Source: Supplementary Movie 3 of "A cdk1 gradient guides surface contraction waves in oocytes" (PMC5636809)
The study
The authors film oocytes of the bat star Patiria miniata during meiosis, with physical and biochemical perturbations and mathematical modelling, to find what drives the large shape changes called surface contraction waves and what links them to the cell cycle.

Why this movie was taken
It is part of the search for the signalling pathway behind these shape changes. One oocyte, with no inhibitor mentioned, expresses EGFP-rGBD, the GTP-binding domain of Rhotekin, a reporter that binds the active, GTP-bound form of the GTPase RhoA. The single fluorescence channel is shown in greyscale. The view is a single confocal slice in the equatorial plane, containing the animal-vegetal axis; in these oocytes the nucleus lies off-centre, at the animal pole. Maturation was induced with 1-methyladenine. The clock is mm:ss, from 00:00 to 59:40, about 20 s per frame judging from the clock and frame count; what time zero marks is not stated. The frame is 241 x 241 µm.

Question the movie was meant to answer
Does the active-RhoA signal change during meiosis, and if so where and when, relative to any change in the oocyte's shape?

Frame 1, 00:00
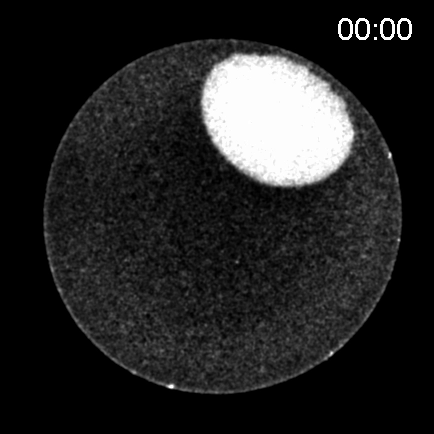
The cell is a bat star oocyte arrested in meiotic prophase I, or only just leaving that arrest. Its large nucleus, the germinal vesicle, is still intact and sits just under the cortex, marking the animal pole. 1-methyladenine acts on the oocyte surface and leads to activation of Cdk1–cyclin B, which dismantles the nuclear envelope and drives two highly asymmetric divisions, each pinching off a tiny polar body at the animal pole. Beneath the plasma membrane lies the actomyosin cortex. In animal cells generally, GTP-bound RhoA switches it to contraction by activating formins, which build actin filaments, and ROCK, which activates myosin II. The rGBD reporter binds active RhoA, so its recruitment from cytoplasm to membrane would show where that switch is on. The test is whether recruitment occurs, and whether it matches shape changes in place and time.

For now the cortex is not contracting: the oocyte is nearly round, about 200 µm across. A thin, faint reporter rim with a few isolated specks is already present, up to twice as bright as the cytoplasm beneath it around the vegetal half and flanks and weaker near the nucleus. It may mark a low basal level of active RhoA. The very bright nucleus, roughly 70 by 90 µm, probably holds accumulated free probe rather than active RhoA, which works at membranes. That pool should mix into the cytoplasm when the envelope fails, so later rim signal must be judged against a changing background.

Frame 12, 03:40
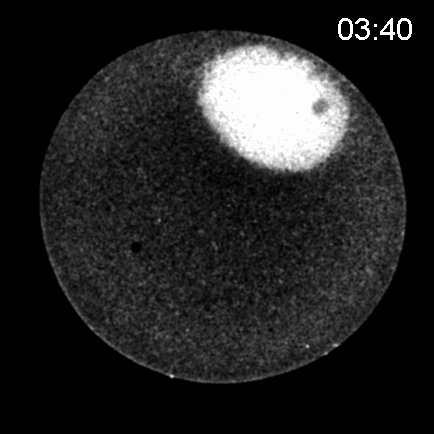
The germinal vesicle is probably beginning to break down, the first sign that Cdk1–cyclin B activation has reached the nucleus. Its edge stays sharp until about 02:40, then softens by 03:00 and is frayed around much of its circumference by 03:40, as if the probe were starting to cross a failing envelope. In other work on starfish oocytes, nuclear pore disassembly first makes the envelope leaky, then an actin shell assembles under it and tears it open (PMC7028370). This movie labels neither, and most probe is still confined.

A shift in the optical slice could contribute to the blur: a round, probe-poor body, perhaps the nucleolus, has appeared within the nucleus, and a dark inclusion, possibly a vesicle or droplet, in the cytoplasm.

The cortex shows no activation. Its faint reporter rim gains no local enrichment and is, if anything, weakening, most clearly on the flanks, while the oocyte is only slightly broader. Nuclear change therefore precedes any RhoA activation or contraction, and the weak basal signal may already be falling.

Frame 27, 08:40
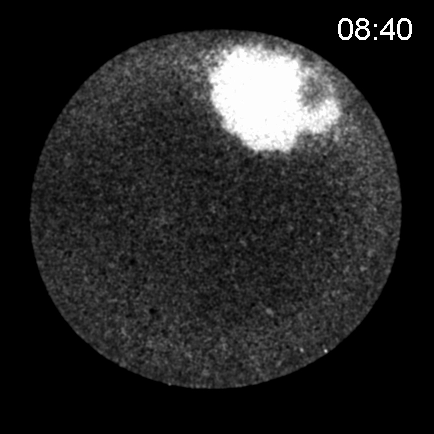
The germinal vesicle is now coming apart, and unevenly. Until about 07:00 it keeps a frayed oval outline as it shrinks. By 08:00 a notch opens on its deep side near the nucleolus-like body, and by 08:40 that flank is broken into a lobe around the dim patch, while the opposite edge remains better defined. A faint haze of reporter now surrounds the nucleus, mainly in the cytoplasm toward the animal pole and on the broken side. This fits free probe leaking out and cytoplasm entering through a failing envelope, which strengthens the earlier reading of breakdown.

The dark body widens from about 8 to 17 µm before its border blurs. A nucleolus normally disassembles at this stage, so cytoplasm intruding or a shifted slice is likelier than growth.

The weak cortical rim disappears over the same minutes. Around the vegetal half it was nearly twice as bright as the cytoplasm at 03:40 and is no brighter than it by 08:40, and the oocyte stays nearly round. A companion oocyte given a ROCK inhibitor loses its early rim at this stage too, so a slice shift alone is unlikely. A fall in basal RhoA activity as Cdk1 rises would explain it, but this is a guess. Nuclear disassembly is therefore well under way without any cortical activation.

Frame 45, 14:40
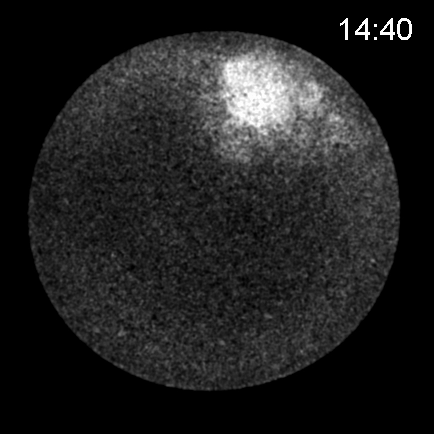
The germinal vesicle is losing its identity as a compartment, and its contents are mixing slowly into the animal-half cytoplasm. The densest remnant falls from roughly 70 by 55 µm to 55 by 40 µm. Its deep edge becomes jagged by 11:40, as if tongues of cytoplasm were pushing in, and a diffuse halo spreads below it and along the adjacent subcortical cytoplasm. The remnant was saturated at first, so its true loss of probe is probably greater than it appears.

The dim patch fades and can no longer be picked out by 14:40, consistent with nucleolar disassembly or simple mixing. A probe this small should diffuse tens of micrometres within a minute or so, so its persistence suggests retention by nuclear binding or a residual gel-like matrix. Actin meshwork fills this region in other starfish work but is unlabelled here.

RhoA activation remains undetectable: the spreading probe produces no distinct cortical rim, even beside the nucleus, and the oocyte keeps its shape. Access to released probe alone is therefore not enough to label the nearby cortex.

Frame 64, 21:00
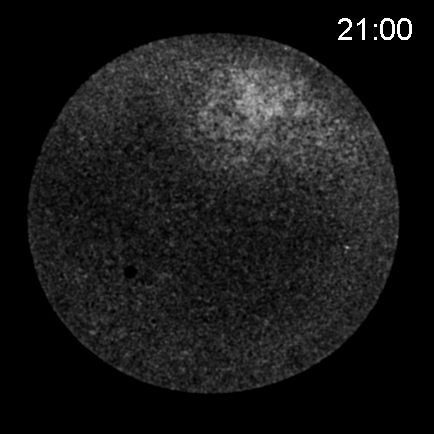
The last dense remnant of the germinal vesicle is dispersing, leaving its contents as a graded cloud in the animal-half cytoplasm. The core remains compact until about 16:40, then loses its edge by 18:00. By 21:00 it is a patchy haze roughly 105 by 55 µm, much dimmer at its centre and spread deeper and sideways. Mixing and loss of probe retention probably both contribute; a dark inclusion sharpening in the cytoplasm hints at a shifted slice, which could account for part of the fading.

The vegetal half remains dim, so mixing is still incomplete. Other nuclear proteins could be similarly uneven, although this probe cannot show that.

RhoA still shows no activation at the cortex: there are only isolated specks, no continuous rim, and the oocyte remains about 209 by 203 µm. This quiet would suit high Cdk1 activity, which in other cells restrains the RhoA activator Ect2 until anaphase, but neither Cdk1 nor the spindle is visible here.

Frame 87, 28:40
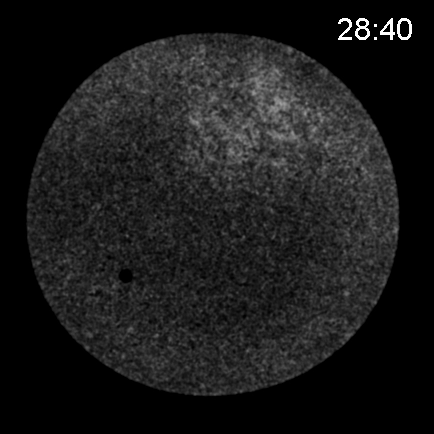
The oocyte appears to be in a quiet stretch of meiosis, with its former nuclear contents dispersing slowly and its cortex still uncontracted. The animal-half cloud is compact until about 24:40, then grows patchier and dimmer; by 28:40 it is a broken haze with its densest patch on the animal side. A dark cytoplasmic inclusion drifts only about 3 µm, giving no sign of strong streaming.

A freely diffusing probe should have evened out by now, so I would qualify the earlier claim of incomplete mixing. The old nuclear territory probably also holds fewer yolk granules and organelles, leaving more space for probe, and fades as granule-rich cytoplasm intrudes. Residual binding remains possible.

RhoA activation is still undetectable: no reporter rim forms at either pole, and the oocyte stays about 209 by 204 µm. Nearly 20 minutes after the envelope visibly opened, breakdown has not triggered a prompt cortical response. Spindle assembly may be under way, but is unlabelled.

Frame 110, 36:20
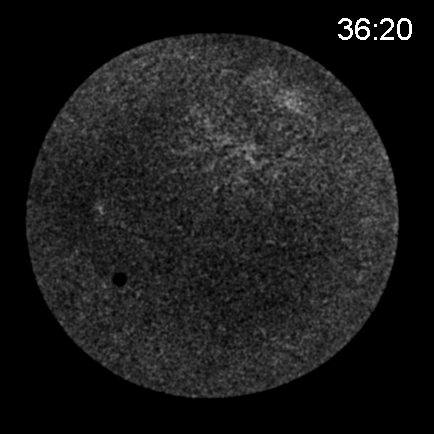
The former nuclear territory is breaking into separate remnants while the cortex stays quiet. From about 31:20 a dimmer gap opens within the animal-half cloud. By 36:20 it divides a compact patch, roughly 26 µm beneath the animal-side surface, from a ragged, fading streak nearly 40 µm deeper. Granule-rich cytoplasm intruding between pockets of nuclear material would explain this better than simple diffusion, which should smooth the cloud rather than split it.

The superficial patch holds its place for about five minutes while the rest fades. It could be a granule-poor zone around the forming spindle, but that is a guess, since neither chromosomes nor microtubules are labelled. Being well inside the cytoplasm, it is not evidence of RhoA activation at the cortex.

The reporter still forms no rim at either pole, and the oocyte remains about 210 by 206 µm. The dark inclusion again shifts only about 4 µm, so any cytoplasmic flow near it is slow. The oocyte shows no sign yet of anaphase or polar body formation.

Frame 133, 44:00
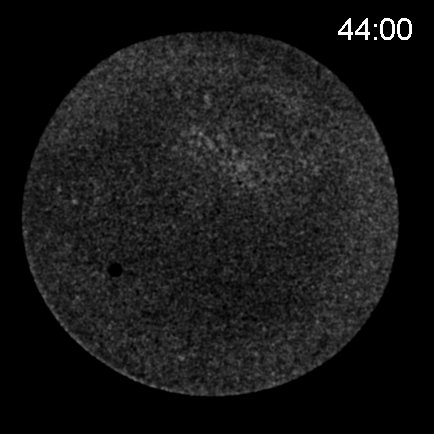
RhoA is probably beginning to switch on at the vegetal cortex, the first localized activation in this movie. By 44:00 a thin, faint reporter rim lines roughly 70 µm of membrane opposite the former nucleus; it was not distinct at 42:40. The probe-rich nuclear remnant lies far away, so recruitment to active RhoA explains the rim better than extra probe would, although it must persist to be certain.

Any contraction is only starting. The oocyte broadens slightly to about 212 by 206 µm, while the dark inclusion moves about 5 µm away from the vegetal side after 41:20, as if cytoplasm were being displaced. Drift could contribute.

A vegetal start would fit Cdk1 activity falling first where nuclear contents are sparsest, relieving inhibition of Ect2; this is a guess, since neither is labelled.

The superficial animal-side patch has nearly faded, weakening my suggestion that it marked the spindle, while the deeper streak persists.

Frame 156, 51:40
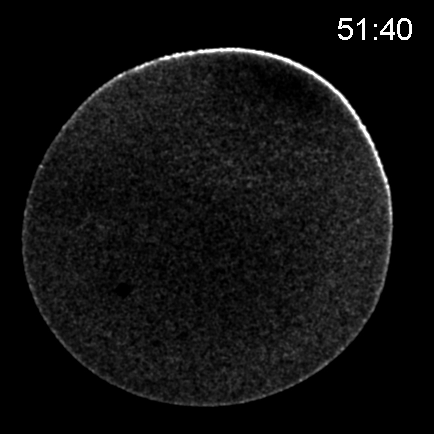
A wave of RhoA activation sweeps the cortex from vegetal to animal pole, and contraction follows close behind its leading edge. The faint vegetal rim was a true onset: by 45:20 it brightens and its membrane flattens. Two fronts then climb opposite flanks, straightening each locally by 49:00, and meet over the animal pole by about 50:20. That is roughly 55 µm per minute, faster over the animal half. On the flanks the reporter usually rises 40 seconds to 2 minutes before flattening is measurable, and the two peak almost together. By 51:40 a strong band covers the animal cap, which still bulges, perhaps squeezed by the contracting flanks. The vegetal cortex dims and rounds out again but keeps a weak rim, so RhoA is largely, not wholly, switched off behind the wave, presumably by GAPs; one, RGA-3/4, chases Rho waves in other work (PMC9206115).

Cytoplasm moves accordingly: relative to the oocyte's centre, the dark inclusion shifts about 15 µm toward the animal side by 47:20, then about as far back. In other starfish oocytes the contraction wave drives such a flow and reversal (PMC6264906).

The direction fits falling Cdk1 releasing Ect2 first vegetally, though self-propagating RhoA activity could help carry the fronts. The animal band's strength may reflect added spindle signals, but no polar body is visible yet. A probe-poor zone about 45 by 20 µm forms beneath the cap from about 51:00, as the band arrives. General interior dimming fits probe recruitment to the membrane, with bleaching possible.

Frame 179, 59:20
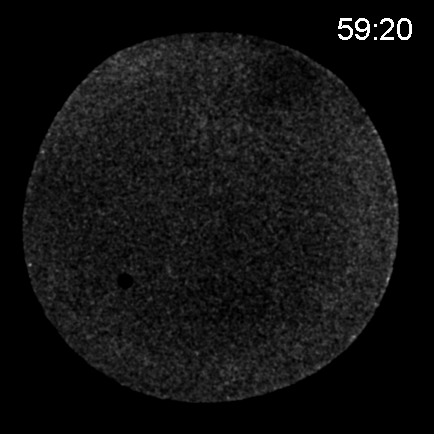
The RhoA wave ends at the animal pole: activation closes in on a small cap and then switches off, completing a single vegetal-to-animal pulse of about 15 minutes. The strong reporter band shrinks from roughly 200 µm of cortex to 100 µm by 54:20 and 40 µm by 55:20; a faint patch lasts to about 58:20 and is indistinct by 59:20. The weak rim left over the rest of the cortex also fades, mostly between 57:00 and 59:00 and even vegetally, so RhoA is finally silenced around the whole section.

Cap contraction lags its signal. The cap flattens only from about 52:20, some two minutes after the band arrived, carries a shallow dent from about 54:00 to 56:00, and recovers about a minute after the reporter falls. Slight flattening and faint reporter both remain at 58:00, and by 59:20 the oocyte is round, about 212 by 209 µm. The time needed to build and dismantle actin and phosphorylated myosin probably sets the delay.

The probe-poor zone beneath the cap narrows and begins to refill as the band fades, so recruitment of probe to the membrane may contribute. The zone is much narrower than the early band, however; packed granules or spindle-associated material might also exclude probe. No polar body appears in this plane, so completion of the first division cannot be confirmed.

Active RhoA thus matches the shape change in place and precedes both its onset and its relaxation, but proving it drives contraction requires inhibition.

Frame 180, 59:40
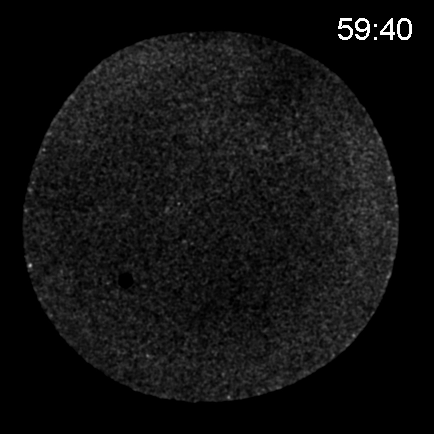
The oocyte is back at rest: nothing changes beyond flicker in these last 20 seconds. The rim carries only isolated specks at both poles, the outline stays about 212 by 209 µm, and the dark inclusion does not move measurably. RhoA activity has therefore fallen below what this probe detects, and the cortex has relaxed around the whole section. The probe-poor zone beneath the animal cap has partly refilled but is still faintly visible, outlasting the reporter band and the flattening, so membrane recruitment alone is unlikely to explain it.

Over the movie, a weak basal rim fades during nuclear breakdown, active RhoA then stays undetectable through a long quiet period, and finally it crosses the cortex once, from vegetal to animal pole, with local flattening close behind it. A transient pulse suits a cell-cycle trigger, probably falling Cdk1 activity at meiosis I exit, but no Cdk1, spindle or polar body is visible here to confirm that timing. The second meiotic division, if it follows, lies beyond the recording.

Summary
The oocyte begins with an intact germinal vesicle at the animal pole and a weak reporter rim, perhaps basal RhoA activity. The nucleus, probably under Cdk1–cyclin B control, begins to break down by 03:40, is visibly open by 08:40 and disperses by about 21:00, leaving a patchy animal-side remnant that lasts past 36:20. The weak rim fades by 08:40; the cortex then stays quiet and the cell nearly round.

Active RhoA then crosses the cortex once. The rGBD rim appears vegetally by 44:00, climbs both flanks by 49:00, covers the animal cap by 51:40 and closes toward the pole before fading by 59:20. A weak rim stays behind the wave until about 57:00 to 59:00, when it is lost everywhere. Local flattening follows the front, and cytoplasm shifts first animally, then back. RhoA is known to drive actin assembly and myosin II activation, so the band probably marks contracting cortex, which relaxes as RhoA is switched off. Falling Cdk1 activity at meiosis I exit is the likely trigger, but neither Cdk1, spindle nor polar body is seen.

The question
Yes. In this oocyte and plane, the movie clearly shows active RhoA changing at the cortex as a single vegetal-to-animal wave, about 44:00 to 58:20. The comparison runs from no distinct rim at 28:40, through the vegetal rim at 44:00 to 45:20 and flank fronts at 49:00, to the animal band at 51:40 and loss by 59:40. On the flanks the reporter usually rises 40 seconds to 2 minutes before flattening is measurable, and the two peak almost together. The animal cap flattens about two minutes after the band arrives and recovers about a minute after the signal falls.

The meiotic timing is answered only partly: the wave comes long after nuclear breakdown, but anaphase is not visible. This movie cannot test causation. In the companion movie of one oocyte given a ROCK inhibitor, an rGBD wave still spreads from the vegetal side but the cortex outside the animal cap barely flattens, which places RhoA upstream of ROCK-dependent contraction. There the signal also stays strong across that cortex for about ten minutes, hinting that ROCK or contraction helps switch RhoA off.

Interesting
Nuclear contents stay uneven long after envelope breakdown, with a remnant still present at 44:00. Other nuclear regulators could form a similar gradient that sets the wave's direction. The persistence is clear here; its regulatory role is not shown. A companion movie shows cyclin B highest at the animal pole and falling across the cell, and related work attributes the wave to a Cdk1 gradient (PMC6264906). Centrifuging oocytes to displace the nucleus, while imaging Cdk1–cyclin B and rGBD, would test it.

The animal cap changes shape later than its reporter, both as it flattens and as it relaxes. Assembly and turnover of actin and phosphorylated myosin could set this delay. I am moderately sure of the lag of about a minute at relaxation, since the reporter is saturated at its peak and a faint patch persists to 58:20. Imaging myosin with rGBD, and acutely inhibiting ROCK at the animal stage, would test it.

A probe-poor zone forms beneath the animal cap as the band arrives, about 51:00, partly refills as it fades, and remains faintly visible at 59:40. Recruitment of probe to the membrane may contribute, but the zone is narrower than the early band and outlasts it; spindle-associated material or packed granules might exclude probe. I am fairly sure it exists, not what it is. Microtubule, chromosome and yolk labels, with an inert fluorescent protein as a volume control, would distinguish these.

